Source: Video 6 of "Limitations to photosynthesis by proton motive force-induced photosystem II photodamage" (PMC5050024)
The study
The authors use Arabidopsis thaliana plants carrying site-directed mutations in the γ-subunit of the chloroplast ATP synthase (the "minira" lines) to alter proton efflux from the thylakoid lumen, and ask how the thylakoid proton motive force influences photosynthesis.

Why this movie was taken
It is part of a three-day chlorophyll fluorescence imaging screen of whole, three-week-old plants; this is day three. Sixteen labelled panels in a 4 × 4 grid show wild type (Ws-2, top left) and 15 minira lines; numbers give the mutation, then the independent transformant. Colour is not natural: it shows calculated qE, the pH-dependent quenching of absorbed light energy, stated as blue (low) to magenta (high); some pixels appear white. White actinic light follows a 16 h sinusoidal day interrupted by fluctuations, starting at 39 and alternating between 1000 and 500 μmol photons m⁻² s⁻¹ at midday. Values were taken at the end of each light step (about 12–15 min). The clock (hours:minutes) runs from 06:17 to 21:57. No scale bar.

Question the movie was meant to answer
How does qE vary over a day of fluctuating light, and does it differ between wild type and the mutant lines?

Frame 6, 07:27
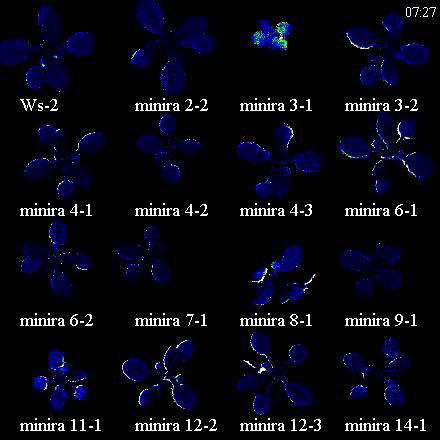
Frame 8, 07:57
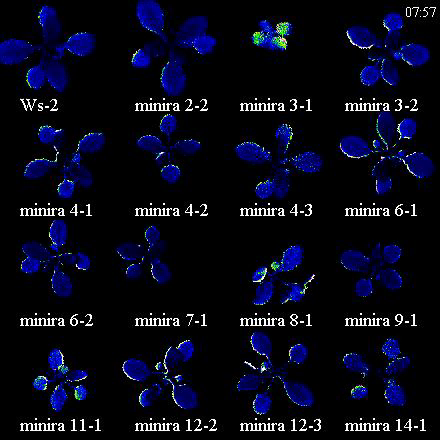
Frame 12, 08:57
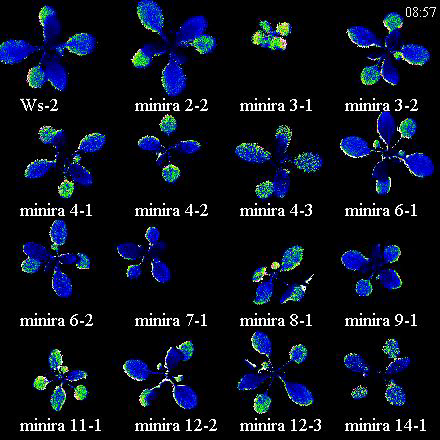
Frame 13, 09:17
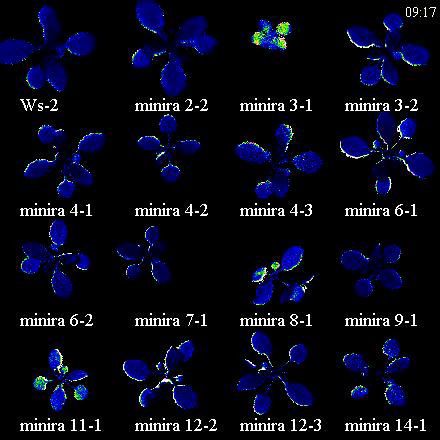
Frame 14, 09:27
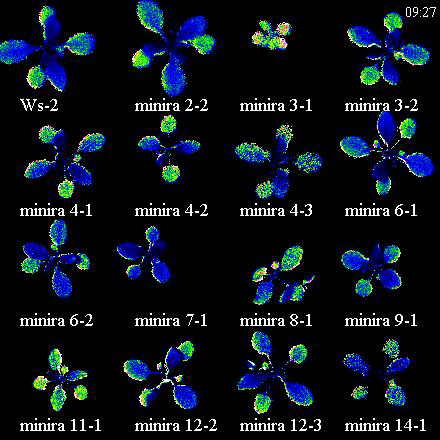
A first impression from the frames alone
Minira 3-1 quenches more in the evening than at matching morning light, the opposite of Ws-2's afternoon loss. Seen: at 20:27, 3-1's outer leaves are high, with pixels near the top of the scale; at 07:57 they are mostly intermediate. At 21:27 the rosette is intermediate, but at 06:57 it is mainly low with a few intermediate patches. Ws-2 at 20:27 is about equal to or below its 07:57 level. If the sinusoid is centred near 14:00, both morning frames had as much light as their evening partners or more, so the comparison is conservative. Inference: a full day of fluctuating light leaves a memory in 3-1 that Ws-2 lacks. Candidates are accumulated zeaxanthin making PsbS quenching more sensitive to lumen pH, synthase activity lost during the day, or ATP demand falling with photodamage. A fixed restriction of proton efflux alone would give symmetrical curves.

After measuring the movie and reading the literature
Evening quenching excess mostly one mutant plant
One strongly affected Arabidopsis ATP-synthase mutant plant shows more light-energy quenching in the evening than under the same light in the morning, but most other plants in the movie do so too at dim light, and the paper's averages over several plants of this line show it only at the dimmest light steps.

Energy-dependent quenching (qE) reports how acid the thylakoid lumen is and how strongly the antenna responds. Minira 3-1 has very slow proton efflux; the question was whether it also carries a memory of the day that wild type lacks.

What speaks against that comes first. The paper plots this curve for at least three plants, and read by eye its 3-1 mean at bright 333 µmol is about 2.0 in the morning and 1.92 in the evening. By the finding's own criterion the headline pair fails in replicates. Nor is the movie effect peculiar to 3-1: at 246 µmol, 13 of 16 plants exceed a 1.1-fold evening excess, and at 161 eight plants exceed 3-1. It does not follow proton conductivity: 12-2 lacks it, while 4-3, 4-1 and 9-1 show it. Day 2 gives opposite answers with fixed and tracked leaf regions, and its replicate curve is near symmetric.

The observation itself stands for the one plant shown. The log gives identical light, 333 at 07:57 and 20:27, 161 at 06:57 and 21:27. The decoded 3-1 rosette rises from 1.06 to 1.48 and from 0.51 to 0.70; all three outer leaves rise, two of them about twofold. Evening is higher at 14 of 16 matched steps, the exceptions being near the top of the range. Ws-2 is level at 246-420 and 5-16% lower from 506 upward. Small shifts and clipping do not explain the dim-to-middle steps, and qE/(1+qI), which cancels leaf tilt, leaves a 10-38% excess. Pixel misregistration beyond this is not excluded.

A smaller effect is reproducible. Replicate 3-1 plants have higher evening qE at the dim steps (for example 1.02 to 1.32 at 80 µmol) and higher evening qI (about 1.05 to 1.27); 11-1 repeats the dim-step pattern and reverses at 333. Supplements for most other lines were not opened, so I claim no wider group than these two.

Best account, about even odds: ordinary light-history dependence, enlarged in this plant's map by movement or plant variation. Zeaxanthin, synthase loss and ATP demand are all untested here. Zeaxanthin as a light stress memory and rising-versus-falling-light hysteresis in Arabidopsis are published. The source plots the asymmetry without discussing it in the passages read, so little is left as new.

The deciding test is paired dim morning and evening steps in replicate 3-1, 11-1, 12-2 and 4-3, with Fm corrected for leaf angle, de-epoxidation and ECS conductivity. Until then this is a modest new case of a known kind.

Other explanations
1) Per-pixel movie effects (leaf movement or tilt against a dawn Fm) together with single-plant variation as the main cause: about 40%. For: 13 of 16 plants show an excess at 246 regardless of conductivity; movie +40% against replicate about -4% at 333; qE and qI rise together; crescent edges appear on day 2. Against: the brightness-corrected ratio keeps x1.1-1.4 in 3-1 and ±2 px shifts do not remove it at 161-506.
2) White-light chloroplast movement: authors used red light in spectroscopy to avoid misreading it as qI; untested here, small part of rival 1.
3) Unequal light: excluded.
4) ATP synthase activity lost during the day, or falling ATP demand: untested; near-equal replicate qE at bright steps argues against a large change. Under 10%.
5) Clock effect independent of light: 3-1 qE falls on day 1 and in the day-1 plot, so unlikely.

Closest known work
Nearest: PMC5050024 (source, opened): the same experiment as replicate means; the asymmetry is plotted, small, and not discussed in the passages read.
PMC5727089 (opened, passages): zeaxanthin kept after strong light is called a light stress memory allowing rapid reactivation of NPQ; wild type and xanthophyll/PsbS/pgr1 mutants, no ATP synthase mutants or sinusoidal day.
PMC12312291 (opened, passages): hysteresis of fluorescence and NPQ between rising and falling light in Arabidopsis; periods 1 s to 8 min.
PMC9139848 and PMC5413553: search openings only; CAM plant afternoon changes, and a γ-subunit mutant with raised conductivity.
LEFT AS NEW: at most, an explicit statement of the dim-step evening excess in 3-1 and 11-1, which the paper already plots.

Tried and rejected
Unequal light (rejected). Clipping at white (works against the effect). ±2 px misregistration (does not remove it at 161-506; does at 588). Common brightness/tilt factor (removes roughly a quarter to two-fifths of the excess, not all). A 3-1-only effect (rejected: 13 of 16 plants at 246). Scaling with proton conductivity (not supported). A consistent young-versus-old leaf contrast (not secure: top leaf gives opposite signs by step and ROI). Palette index to published units (failed: not one linear relation across lines). ΦII shows no consistent companion change: 3-1 2.09/1.93 at 161, 1.27/1.44 at 333. Leaf tracking by brightest qI (biased upward). A guessed PMC id for the imaging paper was unrelated and discarded.

